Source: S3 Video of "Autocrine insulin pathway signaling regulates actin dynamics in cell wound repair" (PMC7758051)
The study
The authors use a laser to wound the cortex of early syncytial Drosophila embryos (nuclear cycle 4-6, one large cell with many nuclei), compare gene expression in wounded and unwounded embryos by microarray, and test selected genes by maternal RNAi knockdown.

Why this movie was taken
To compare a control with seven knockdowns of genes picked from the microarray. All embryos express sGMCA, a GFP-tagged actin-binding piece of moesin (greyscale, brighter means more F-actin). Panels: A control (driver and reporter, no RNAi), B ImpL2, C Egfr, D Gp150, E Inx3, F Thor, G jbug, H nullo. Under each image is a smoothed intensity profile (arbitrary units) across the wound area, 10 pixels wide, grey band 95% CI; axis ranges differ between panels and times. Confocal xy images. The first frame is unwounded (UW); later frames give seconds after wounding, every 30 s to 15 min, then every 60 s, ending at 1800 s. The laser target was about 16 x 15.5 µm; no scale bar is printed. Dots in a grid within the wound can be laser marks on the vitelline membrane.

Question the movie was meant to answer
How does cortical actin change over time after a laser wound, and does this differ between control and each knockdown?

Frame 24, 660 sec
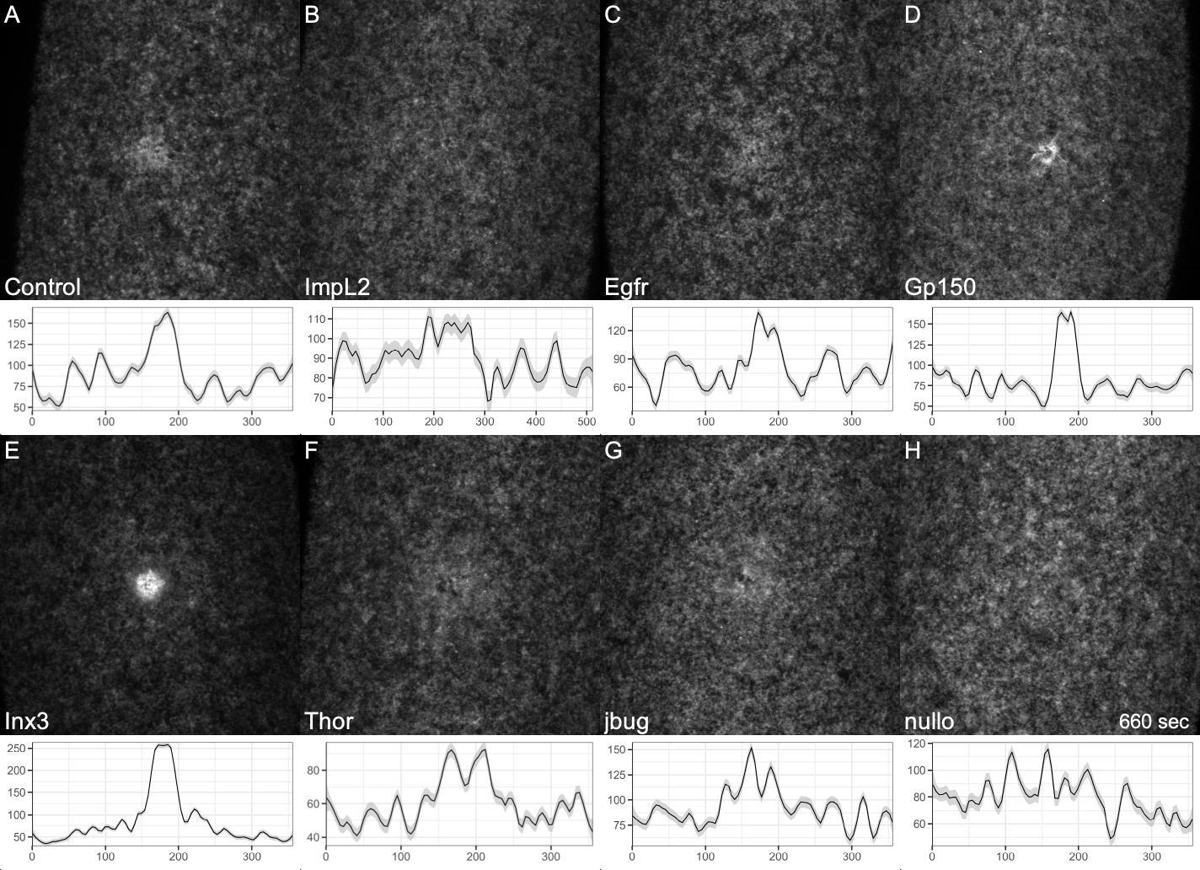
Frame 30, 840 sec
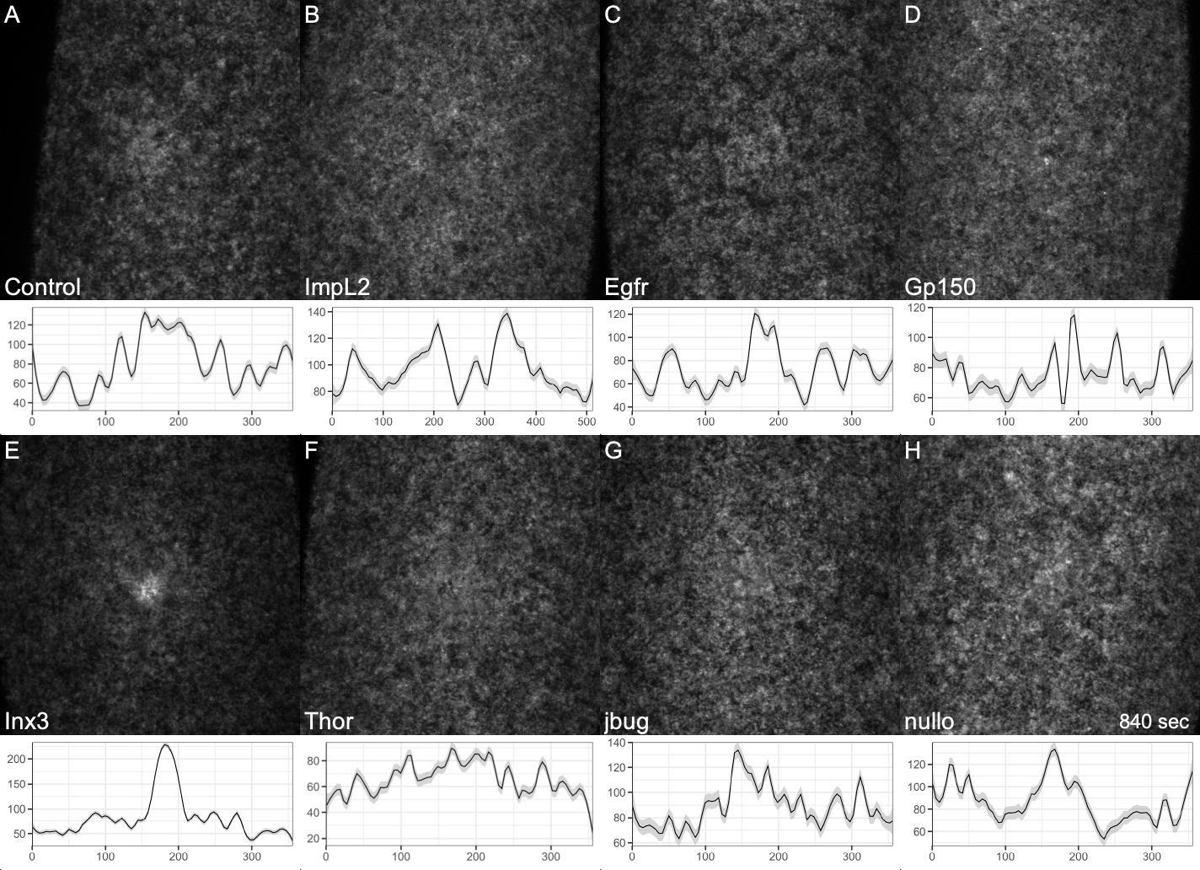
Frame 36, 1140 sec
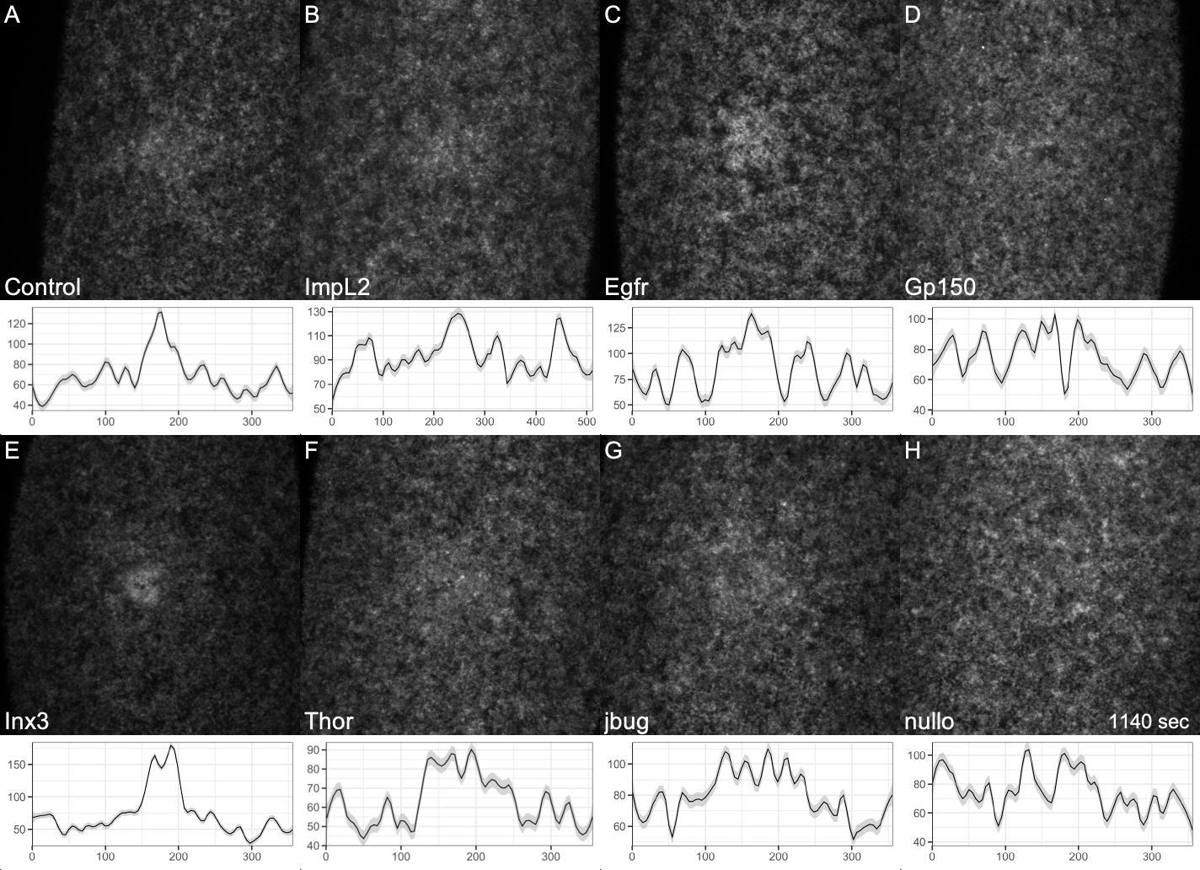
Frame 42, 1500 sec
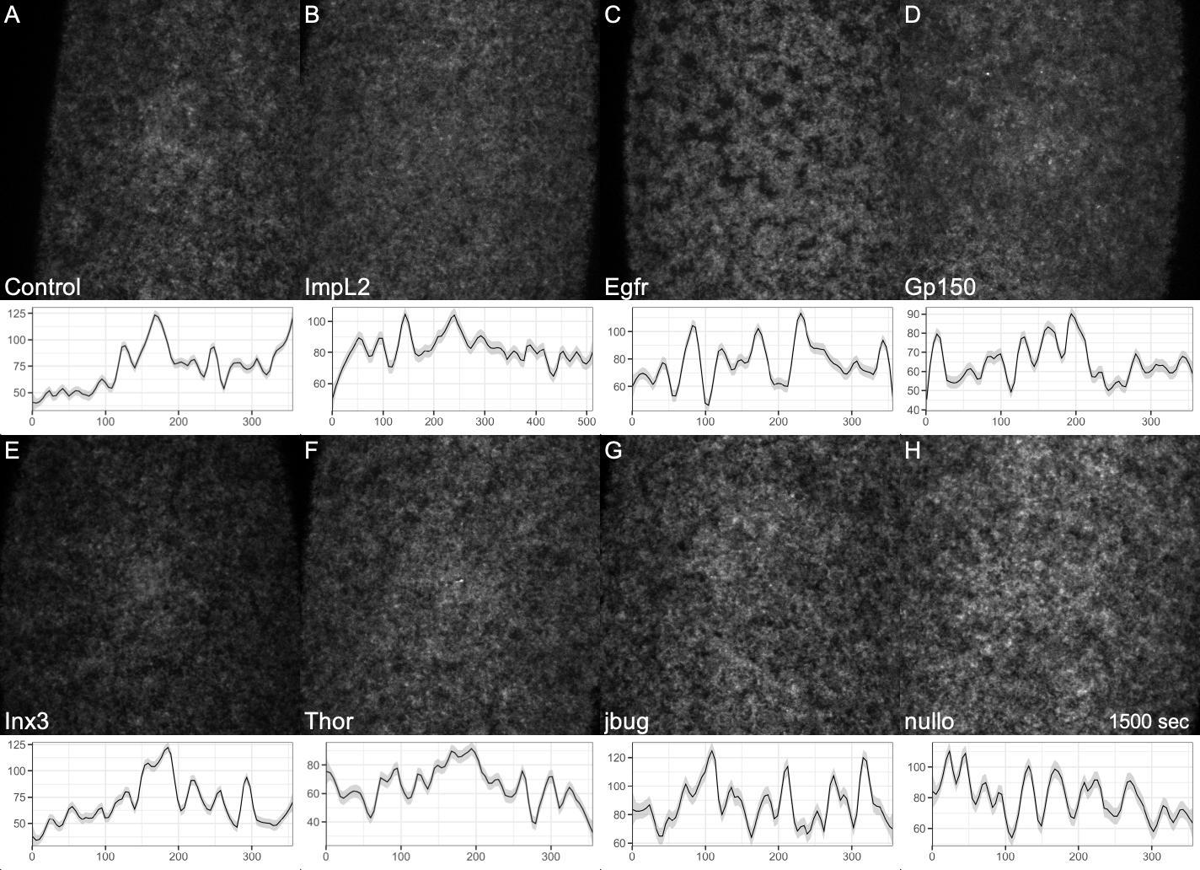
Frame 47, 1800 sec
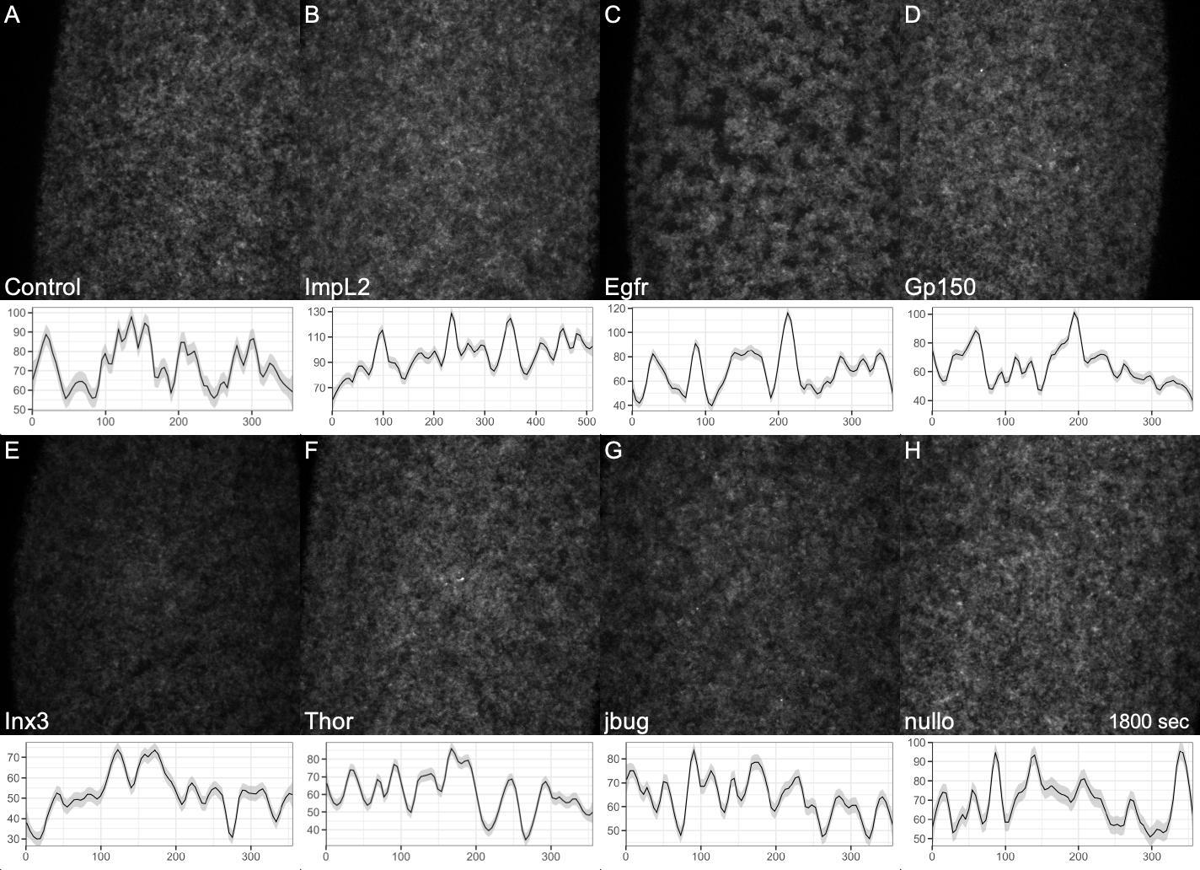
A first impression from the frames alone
Apparently healed cortex produces a second, local F-actin pulse long after the first response has gone. Seen: nullo had blended in by 420 s, and Gp150 had lost its last spot before 1140 s, yet both later gather F-actin over the old wound. In Gp150, broad brightening at 1320 s comes first and becomes centred on the old wound at 1380-1440 s. Inference: the site may keep an altered cortex or residual Rho-family signalling that amplifies a nuclear-cycle-linked contraction, a form of local memory of injury. Embryo curvature brightens the centre of the field and could mimic part of this.

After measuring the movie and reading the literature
Actin can return to a faded wound
In one fly embryo the actin at a laser wound faded completely and then came back as a local patch minutes later, and two other embryos showed weaker or less complete versions of the same thing.

What cannot be settled comes first. The cause would need a nuclear marker, Rho-family reporters, unwounded time-lapses and off-centre wounds; none exists here. The one general test of a link to global contraction pulses came out against it: local excess rose in 18 of 35 pulses.

After a laser wound the embryo's cortex gathers actin, draws the hole shut and fades back. The first reader saw actin return to old wounds in four knockdown embryos. I compared each wound with cortex at the same distance across the embryo, displaced lengthwise, so side-to-side curvature could not create a difference.

A localised late rise is present in three of the four, and a clean fade and return in one. In ImpL2 the wound equals its surroundings at about 720-870 s, then rises 1.4-fold by 1080 s while the surround hardly changes; nothing off-site rises comparably. Egfr has a clear second pulse at 1140 s, but on a plateau that never disappeared. Nullo is moderate and depends on where the centre is placed: the first placement gave nothing. Gp150 fails, since its surround dims and off-site spots rise more. The control shows no local second patch.

Eight of 28 embryos meet a fade-and-return rule, against one of 177 overlapping off-wound boxes, but only two of the five that were also mapped in two dimensions pass there. Outside this movie none passes both tests. With one embryo per genotype, no genotype effect can be claimed.

In ImpL2, Egfr and nullo the surrounding cortex moves inward again, peaking at 2.4-4.3 px/min before or during the pulse; primary closure gives 9-15. However, jbug shows inward motion as strong without a convincing patch, and the flow had no null test. Embryos at this stage contract toward their centre in cycles 4-6 and wounds are made at the midsection. A later ordinary contraction acting on an incompletely remodelled patch is my best guess, at 40%; slow repair of an open rift is close behind. Both are inference.

The paper partly contains this. Fig 4 kymographs show the second block in ImpL2 and Egfr, with arrowheads labelled 'remodeling defect/open wound'. The passages read describe rifts that stay open, not fading and return. Fig 5, quantifying ring measures, was not opened. Passages opened in frog, fly flow and review papers show no such return; the search covered only open titles and abstracts.

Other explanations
1. Delayed repair of a rift that is still open (the paper's account of ImpL2 and Egfr). For: text; Egfr never returned to baseline. Against: ImpL2's box equalled its surround at 720-870 s and no clear gap is seen. 25%.
2. Contraction centre that would exist without a wound: wounds are at the lateral midsection and cycles 4-6 contract toward the cell centre. Against: a 37-39 px patch is small beside an embryo-scale contraction. No unwounded time-lapse to test it. 15%.
3. Local injury memory that re-ignites actin by itself through Rho-family signalling. For: nullo without a nearby global peak. Against: no reporter, not localised in Control, Gp150 or jbug. 10%.
4. Curvature, illumination, focus or box placement. Against for ImpL2/Egfr: lengthwise controls, 2D test, image stacks of 17-20 um. Plausible for Gp150 and partly nullo. 10% overall.

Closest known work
Nearest: PMC7758051 (source, opened in passages). Same data; kymographs show the late block and label it remodeling defect/open wound. Left as new: measuring that in ImpL2 the site first equals its surround and then rises locally, with a second inward movement.
PMC10645513 (opened, passages): cortical contractions toward the centre in Drosophila cycles 4-6; same stage and a possible driver; no wounds.
PMC10918254 (opened, passages): wounding early Xenopus embryos freezes actin waves, which then flow to the wound; that is the primary response, not a return after fading.
PMC9497110 (opened, passages): review of wound repair and cortex remodelling; no second pulse in passages returned.
PMC10036328 (title/abstract only, not opened): Scar/Rac in this wound model.

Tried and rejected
- First nullo centre gave a null result; re-centring gave a moderate one. Re-centring failed for Buffer, so its first centre was used.
- Lagged correlation of R with the surround (0.34 at 150-180 s): dividing by the surround can create it.
- General amplification by far-field pulses: rejected, 18 of 35 rises.
- Control, Gp150 and jbug late rises: not above off-site maxima in 2D.
- First flow script failed; replaced. No flow null; flow centre not tested.
- Some late rises elsewhere (dhd, Girdin, InR, Ilp4) start below the surround, so they may be refilling, not recurrence.

